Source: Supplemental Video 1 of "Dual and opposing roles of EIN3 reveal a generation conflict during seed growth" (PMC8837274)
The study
The authors ask how the transcription factor EIN3, part of the ethylene response pathway, affects early seed growth in Arabidopsis thaliana. Earlier work showed that in some seeds of ein3 mutants the nucleus of the second synergid (a cell beside the egg) stays intact after fertilization.

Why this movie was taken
To follow nuclei in single living young seeds from ein3 mothers crossed with wild-type pollen (ein3/+ seeds), and to time early seed development. Pistils were opened 20 h after pollination and ovules on their septum were imaged in medium under oil, selected at the two-nucleate endosperm stage. The FGR 7.0 marker labels nuclei of endosperm, and of any persisting synergid, green; it also marks zygotes. Grey is probably transmitted light. Single panel, two ovules in view. One picture every 10 min; printed clock (h:min:s) 00:20:00 to 25:00:00. The legend sets zero at the last frame before nuclear decondensation at the two-nucleate stage; whether this holds for both ovules is unclear. Scale bar 50 µm.

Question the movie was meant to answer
How do the number, position and appearance of labelled nuclei in each ovule change over time, and when?

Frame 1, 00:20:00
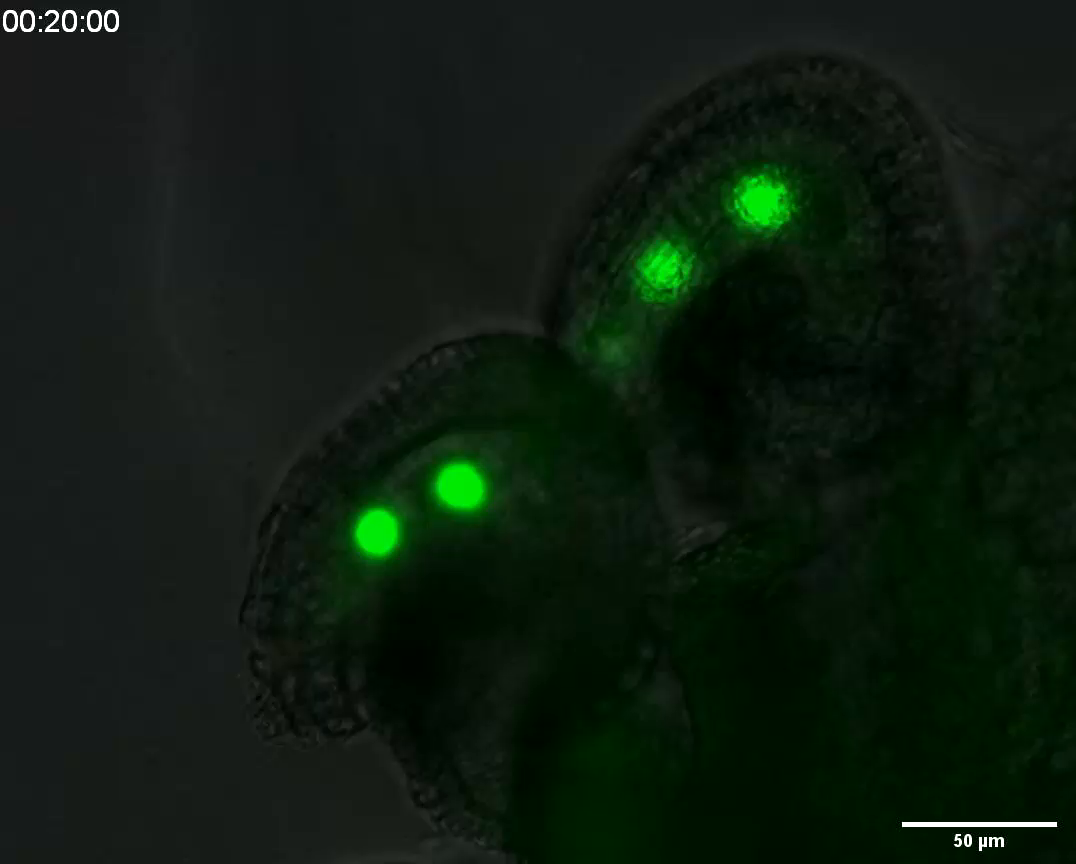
Each ovule here is a seed hours after double fertilization. One sperm has fertilized the egg to form the zygote, and the other has fertilized the central cell, founding the endosperm. Around them, maternal integuments form the future seed coat. In Arabidopsis, early endosperm is a syncytium: nuclei divide in near synchrony without cytokinesis and spread along the sac from micropyle to chalaza. The synergid that did not receive the pollen tube normally fuses with the endosperm, and its nucleus degenerates. With ein3 mothers, some seeds keep that nucleus, so the movie can test whether it persists or divides, and whether endosperm timing changes.

Both seeds contain two bright endosperm nuclei. In the lower seed they are compact, smooth and sharply bounded, as in interphase. In the upper seed they look broader and grainy, but their marker is still concentrated in two separate bodies rather than spread through the cytoplasm, so these too are probably interphase nuclei, blurred and textured by overlying integument cells. Chromosomes and envelopes are not shown, and one frame cannot tell which seed the clock follows. A fainter patch at the upper seed's presumed micropylar end could be the zygote, a persisting synergid or endosperm cytoplasm. The lower seed shows only weak haze there.

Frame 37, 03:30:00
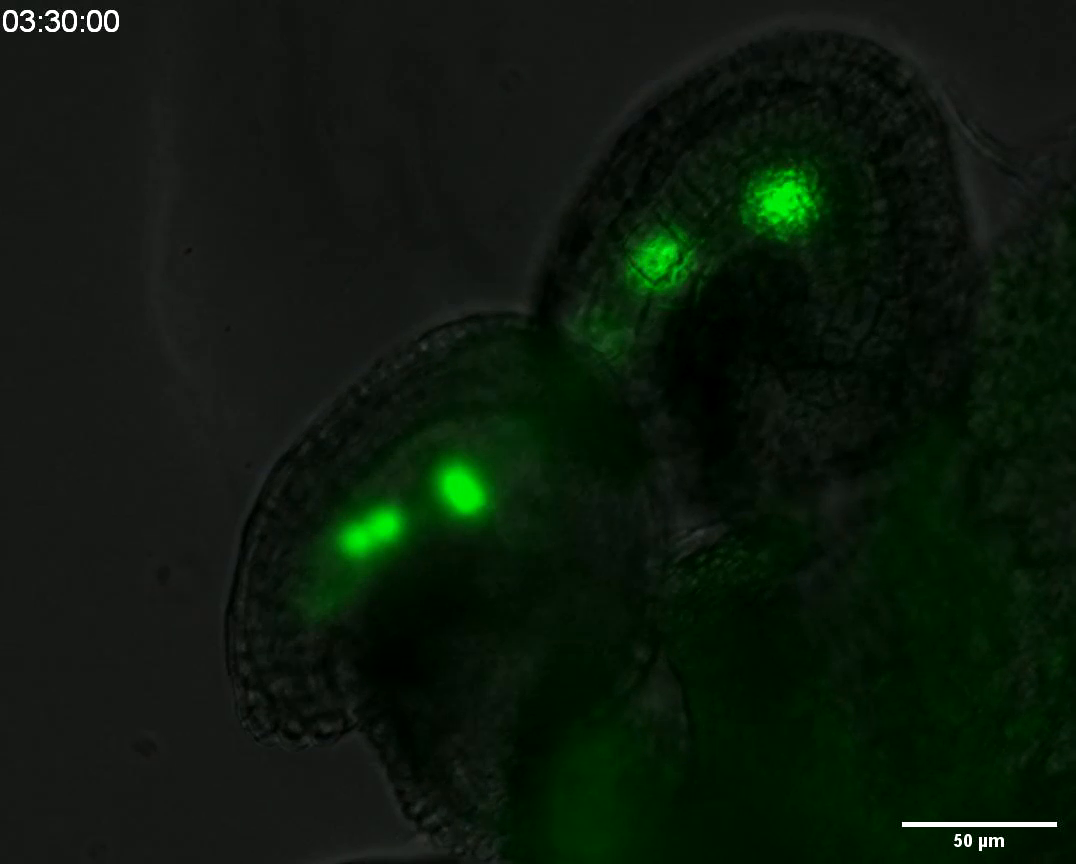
The endosperm of the lower seed has gone through one synchronous mitosis, apparently from two nuclei to four, without visible partitioning of the sac. Both nuclei were intact at 01:00, but by 01:10 the marker had flooded the shared cytoplasm from both, as expected when nuclear envelopes open together. Around 02:20 paired or elongated bodies emerged, then sharpened while the cytoplasm dimmed, so new envelopes are probably re-importing the marker after about an hour of dispersal. The micropylar sisters lie along the sac; the other nucleus has become an oblique, elongated body, probably two overlapping sisters. Shared mitotic signals in the common cytoplasm probably keep the divisions in step.

The upper seed still has two nuclei. They keep their marker for over three hours, so their ragged look is not mitotic entry and is probably light scattered by overlying integument. They move apart from about 38 to 44 µm. The micropylar patches in both seeds remain unresolved; neither shows a distinct synergid nucleus.

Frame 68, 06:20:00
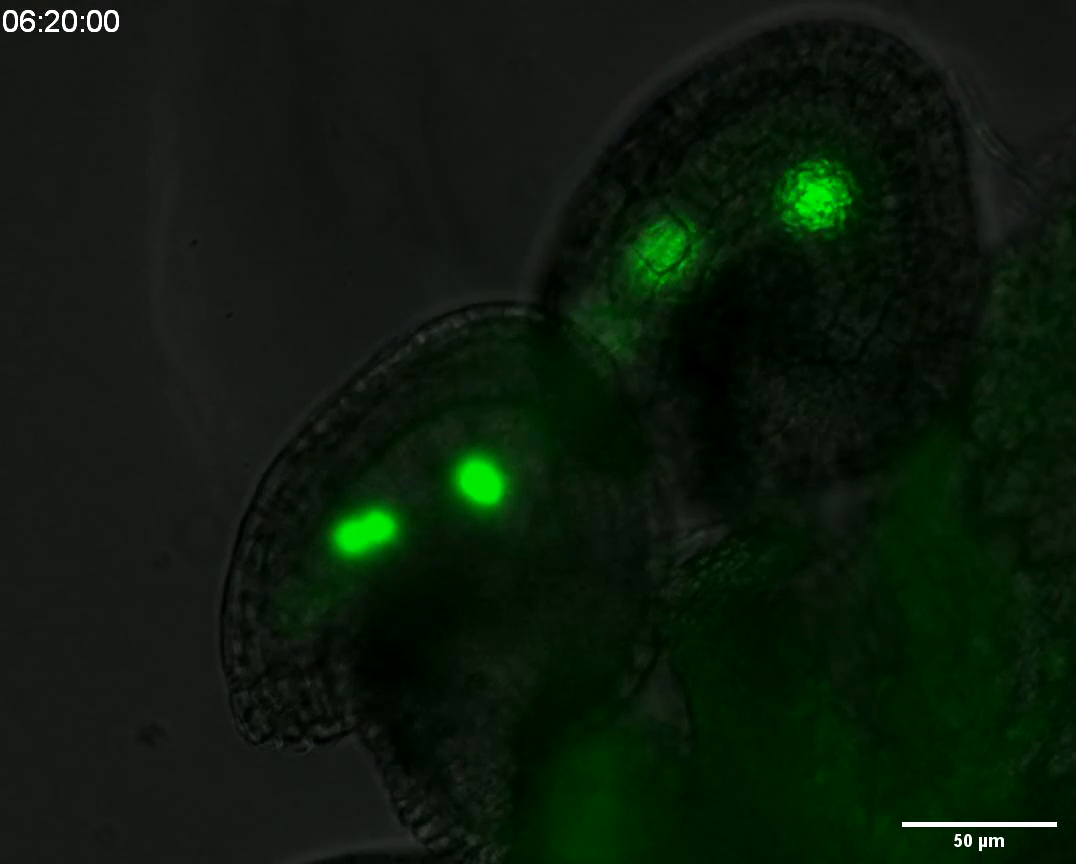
The lower seed's endosperm has settled into interphase after its mitosis. Its nuclei keep their marker and sharp borders throughout, while the residual haze in the cytoplasm fades, as expected if re-formed envelopes have finished importing the marker. The micropylar sisters stay side by side and the body nearer the chalaza becomes rounder, shortening from about 21 to 19 µm without covering more area, so it is changing shape or orientation rather than visibly growing. That body never separates into two, so the count of four still rests on an inferred overlap.

The syncytium is also spacing its nuclei. The gap between the two groups widens gradually from about 32 to 40 µm, mainly because the chalazal body moves away. Cytoskeletal positioning and sac expansion probably both contribute.

The upper seed's nuclei also move apart, from about 44 to 52 µm, but do not divide. Its micropylar-side nucleus looks dimmer, which could simply be focus. Neither micropylar patch resolves into a discrete synergid nucleus.

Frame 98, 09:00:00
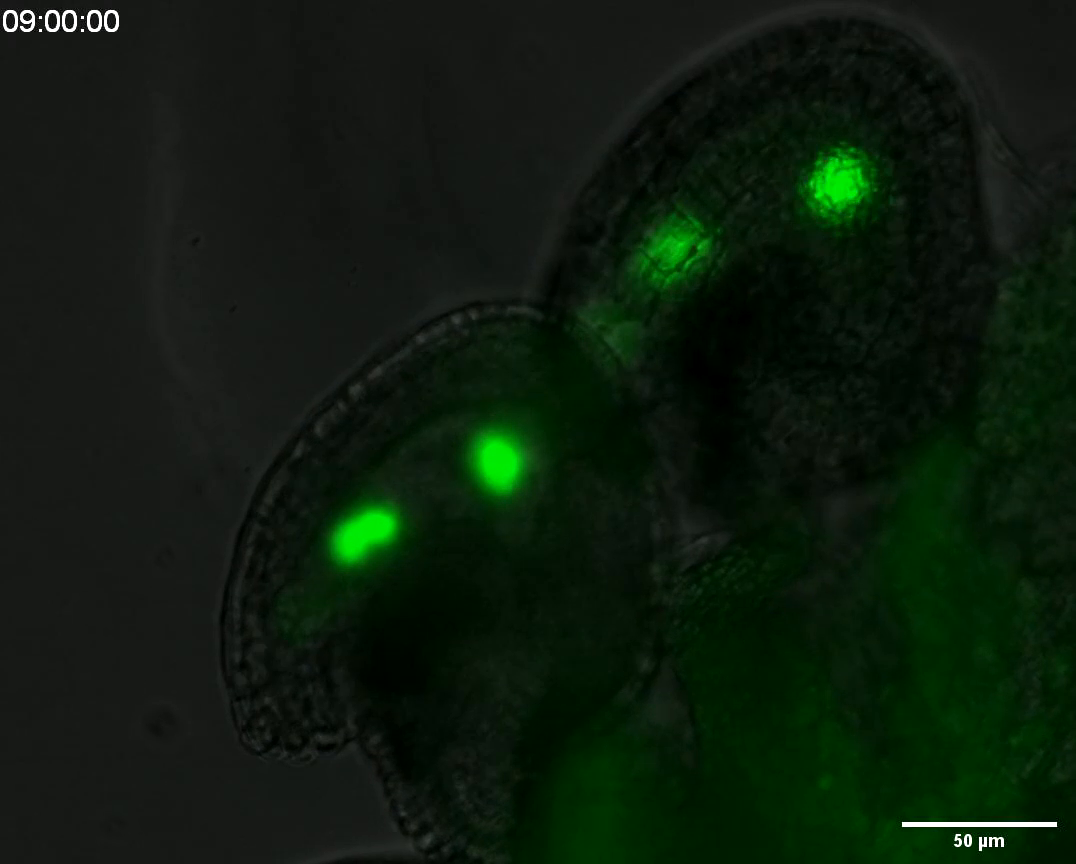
The lower seed's endosperm remains in interphase, more than five hours after its nuclei re-formed, and is still spreading them through the undivided sac. Its nuclei stay sharply bounded throughout, and the marker never floods the cytoplasm, so no second mitosis has begun. The micropylar pair holds its place while the chalazal body moves steadily away, widening the gap from about 40 to 48 µm. Because the pair stays put, drift of the whole seed cannot explain this. Microtubules or actin probably position the nuclei as the vacuole and sac enlarge, though none of these is labelled. The chalazal body rounds up, then lengthens in a new direction, as two overlapping sisters might if they were shifting around each other.

The upper seed still shows two nuclei. Their gap grows only from about 52 to 56 µm, and part of their movement follows the seed's own shift or expansion. Its micropylar signal persists, but cannot yet be assigned to zygote or synergid.

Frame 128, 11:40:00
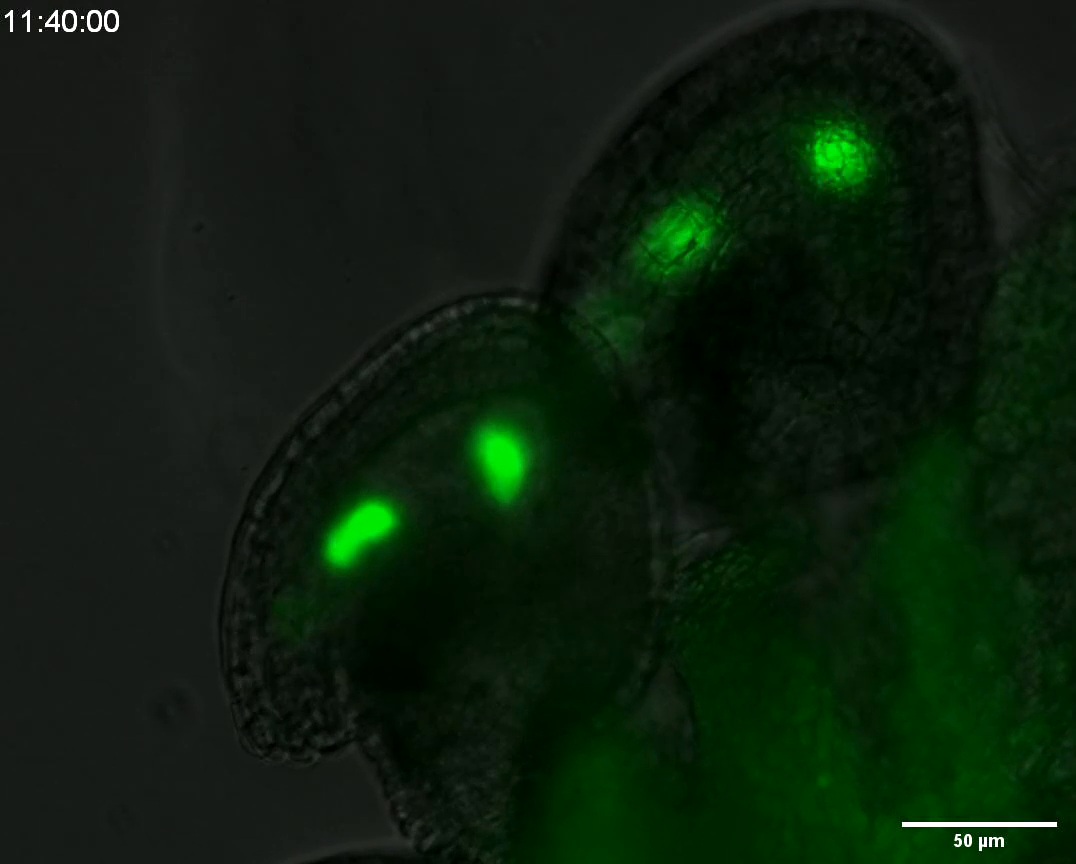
The lower seed's endosperm remains in a long interphase, now more than eight hours after its nuclei re-formed. Both bodies keep sharp borders and no marker spills into the cytoplasm, so the envelopes have stayed closed. Spreading between the two groups has nearly stopped: the gap rises only from about 49 to 51 µm. Instead each group lengthens by about 4 µm at nearly constant width, the chalazal body across the sac, tapering at one end, and the micropylar pair along it, to about 28 µm. Sister nuclei shifting apart within each group would produce this, perhaps with some nuclear growth, and it modestly strengthens the count of four. A single chalazal nucleus stretched by the cytoskeleton could look similar. The micropylar sisters remain touching.

The upper seed has still not divided, and its nuclei stay about 57 µm apart while shifting with the slightly moving or expanding seed. Each sac is a separate syncytium, so one can divide without the other; this seed may be younger, delayed or arrested, perhaps by culture or illumination. Both faint micropylar signals persist without resolving into a synergid nucleus.

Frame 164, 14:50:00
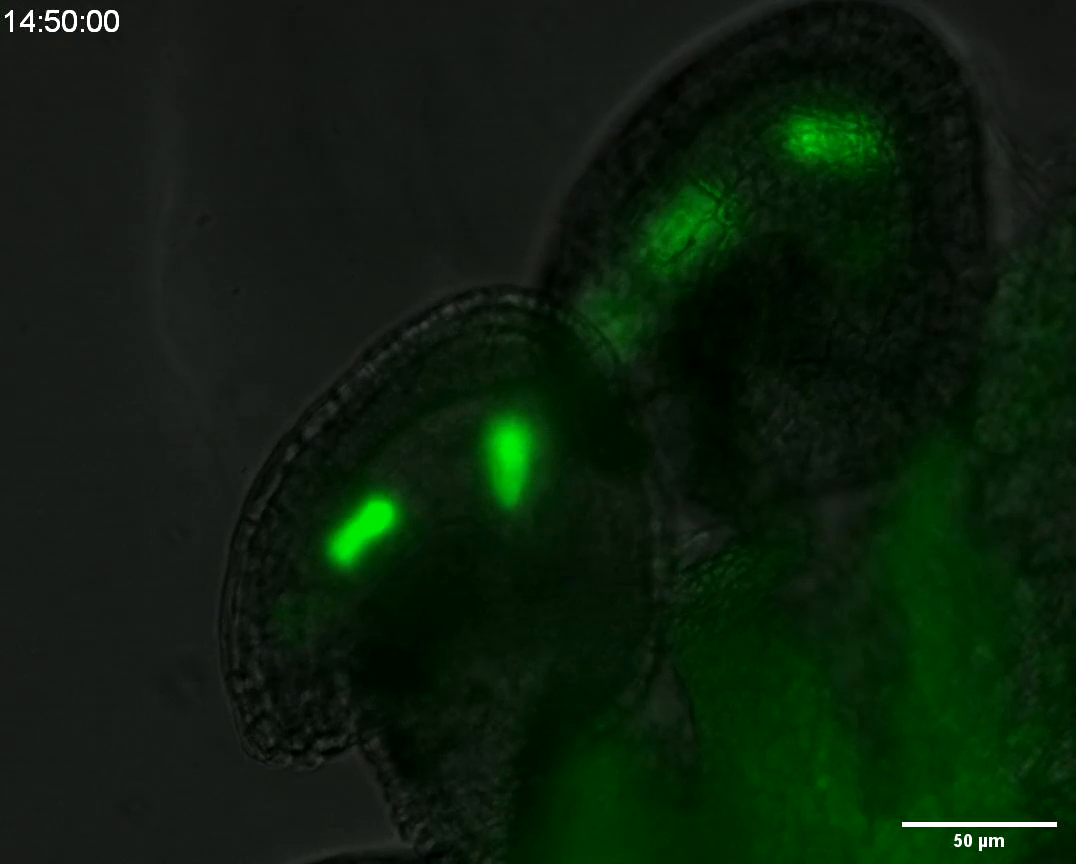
The upper seed's endosperm has now gone through a mitosis, so its long interphase was not an arrest. Its two nuclei entered nearly but not exactly together: the chalazal one was already losing its marker at 11:50 and had largely dispersed by 12:00, while the micropylar one stayed intact until it dispersed by 12:10. The signal spread along the shared cytoplasm, consistent with nuclear envelope opening. The 10 to 20 min lag suggests that the mitotic trigger acted first at the chalazal end, though one division cannot show that it travels as a wave. The lower seed's nuclei stayed bright and sharp throughout, so this was not a loss of focus or a global stimulus.

The marker stayed dispersed through 13:40, regathered in both places by 14:20 and brightened further by 14:50, as expected if new envelopes are re-importing it. The chalazal signal has stretched from about 26 to 33 µm and the micropylar one from about 31 to 35 µm, probably two overlapping sister pairs, making four nuclei, though no sisters are resolved. The patch at the micropylar end merged with the flooded cytoplasm, then reappeared, still without a discrete synergid nucleus.

The lower seed remains in interphase, about twelve hours after its nuclei re-formed. Its chalazal body lengthens again, so shape alone is weak evidence for separating sisters.

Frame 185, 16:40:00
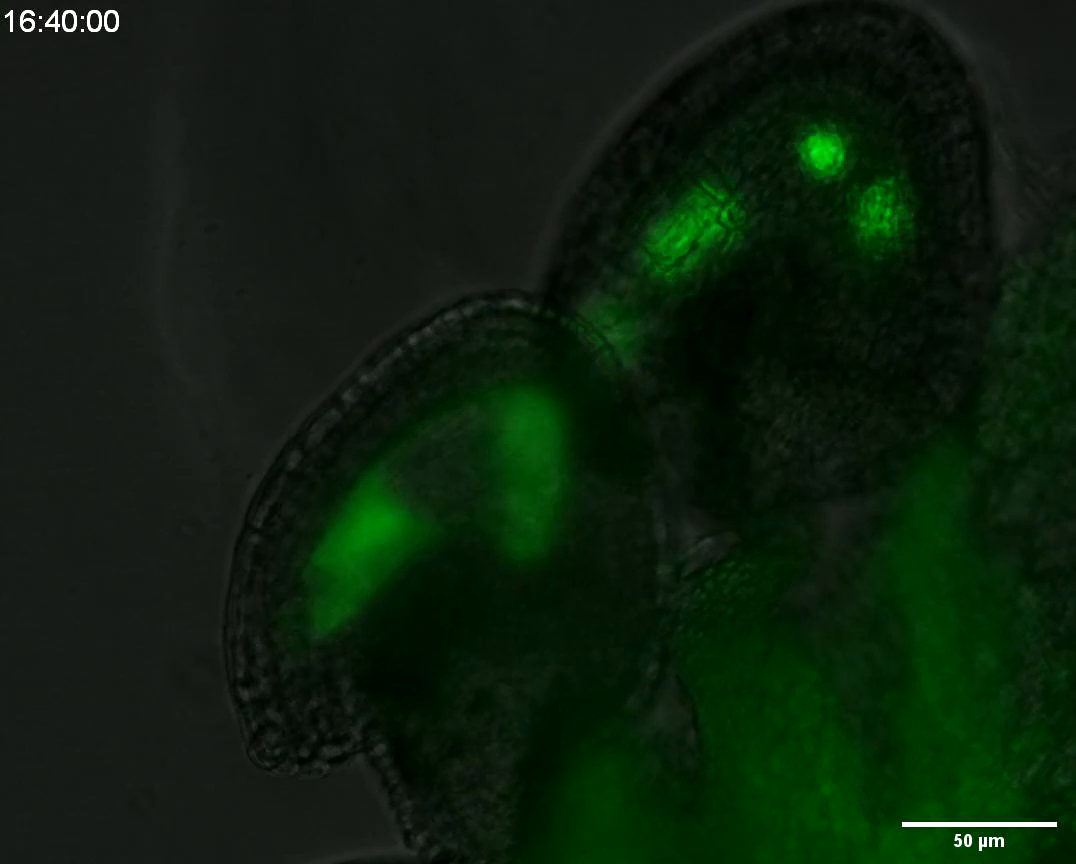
The lower seed's endosperm has entered its second synchronous mitosis, nearly 15 hours after the first began. Its chalazal body showed two lobes by 15:30, supporting overlapping sister nuclei. Both nuclear groups were still distinct at 15:50, though the chalazal one had dimmed, and by 16:00 the marker had escaped from both, as expected from nearly simultaneous envelope opening. It remains dispersed at 16:40, so eight nuclei cannot yet be claimed. The marker pools around each former group, joined by a thin arc along the sac edge; the darker centre is probably vacuole, with cytoplasm displaced to its periphery.

The upper seed has finished mitosis: its chalazal signal resolved into two nuclei by 15:50, now about 27 µm apart, as one moves toward the chalaza. This confirms one inferred sister pair, whereas the elongated micropylar signal still hides its presumed pair, so four remains an inference. The micropylar-end patch there persists without resolving into a synergid nucleus.

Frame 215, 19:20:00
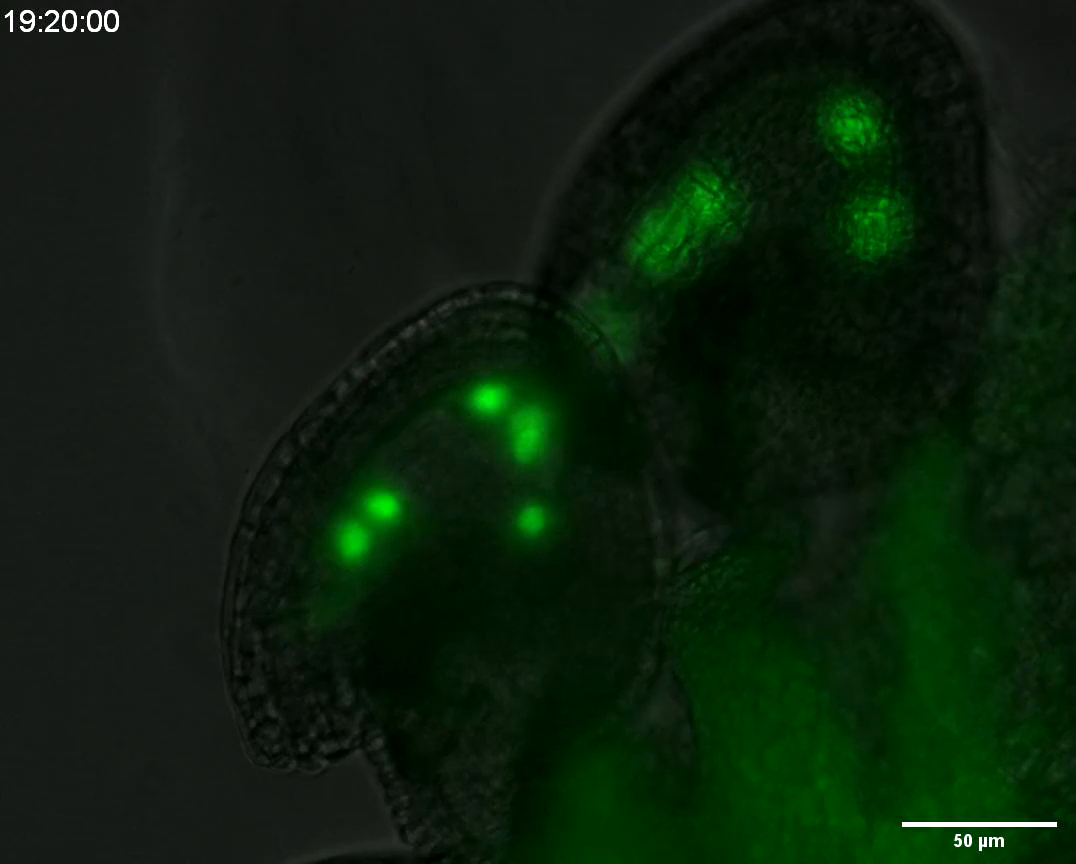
The lower seed's endosperm has completed its second mitosis and rebuilt its nuclei inside a still undivided sac. The marker stayed dispersed through 17:30. Faint foci appeared first at the chalazal end, by about 18:00, and the micropylar pair followed by 18:20; all then sharpened as the cytoplasm dimmed, so re-formed envelopes are probably re-importing it. The syncytium now shows five bodies, two micropylar and three chalazal, all emerging within about half an hour, as expected if a common cytoplasmic signal drives mitotic exit. One chalazal body is elongated and holds more than twice the marker of the lone nucleus nearest the chalaza, so it is probably two nuclei. Eight would be expected from four, so others probably overlap, but the count is not shown. The chalazal set spans the sac's curve, around the dark, probably vacuolar centre.

The upper seed's endosperm remains in interphase. Its resolved chalazal sisters move from about 27 to 32 µm apart. The one farther from the chalaza, compact and bright at first, broadens and dims as it shifts toward the outer margin, by growth or defocus, while its sister changes little. The micropylar body lengthens and looks faintly two-lobed, modestly supporting a hidden pair.

Weak micropylar-end signal persists in both seeds, but no discrete synergid nucleus appears.

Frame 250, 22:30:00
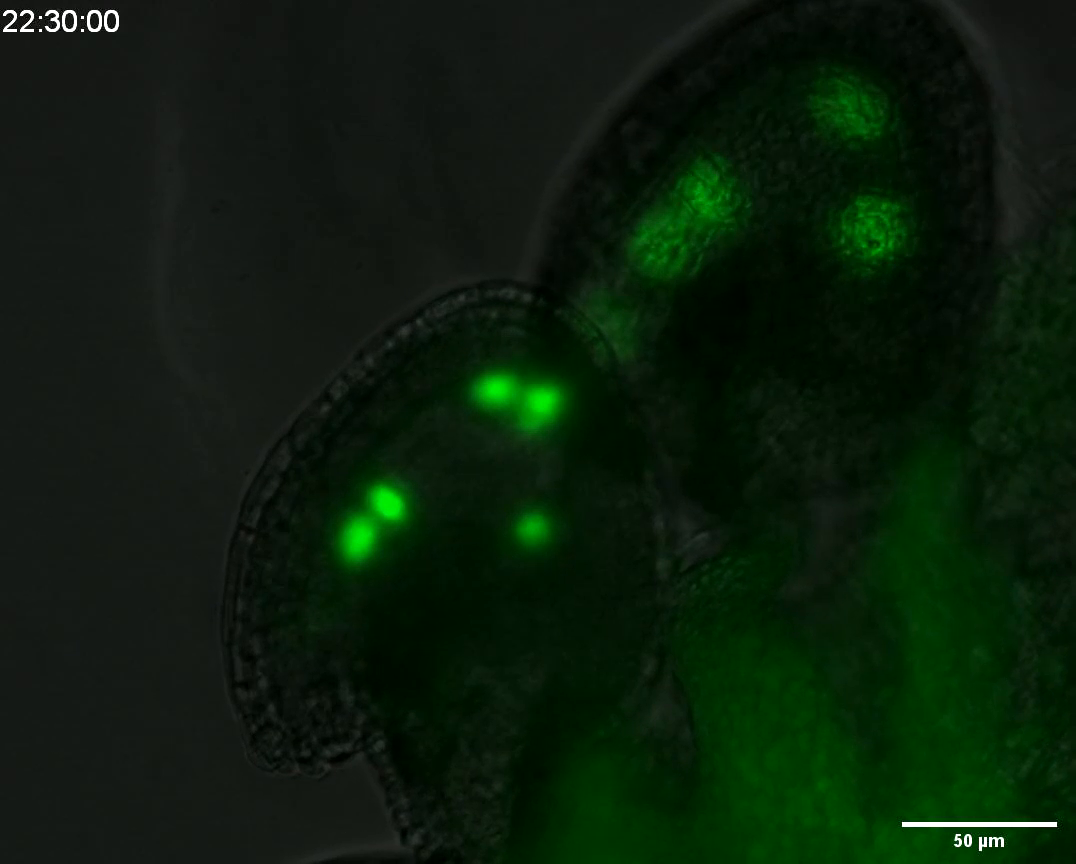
Both seeds' endosperms are in interphase and spacing their nuclei through undivided sacs. In the lower seed the envelopes stay closed, with marker confined to sharp bodies. The micropylar nuclei brighten without clearly enlarging, consistent with continued import rather than growth, and stay about 15 µm apart. The elongated chalazal-side body moves steadily away from the lone chalazal nucleus, widening that gap from about 28 to 40 µm, probably by cytoskeletal positioning around the vacuole. By 21:50 a dimmer second lobe shows beneath it, strengthening the case for two overlapping nuclei, so six are likely and eight remains unproven.

In the upper seed, the micropylar body now parts into two lobes about 22 µm apart, so four nuclei are supported more directly. The other sisters separate from about 32 to 39 µm; the one farther from the chalaza dims, broadens and becomes oval along the outer sac margin, perhaps flattened there or leaving focus.

The lower seed's micropylar haze fades, so much of it was probably leftover cytoplasmic marker, not a synergid nucleus. The upper seed's patch persists, unresolved.

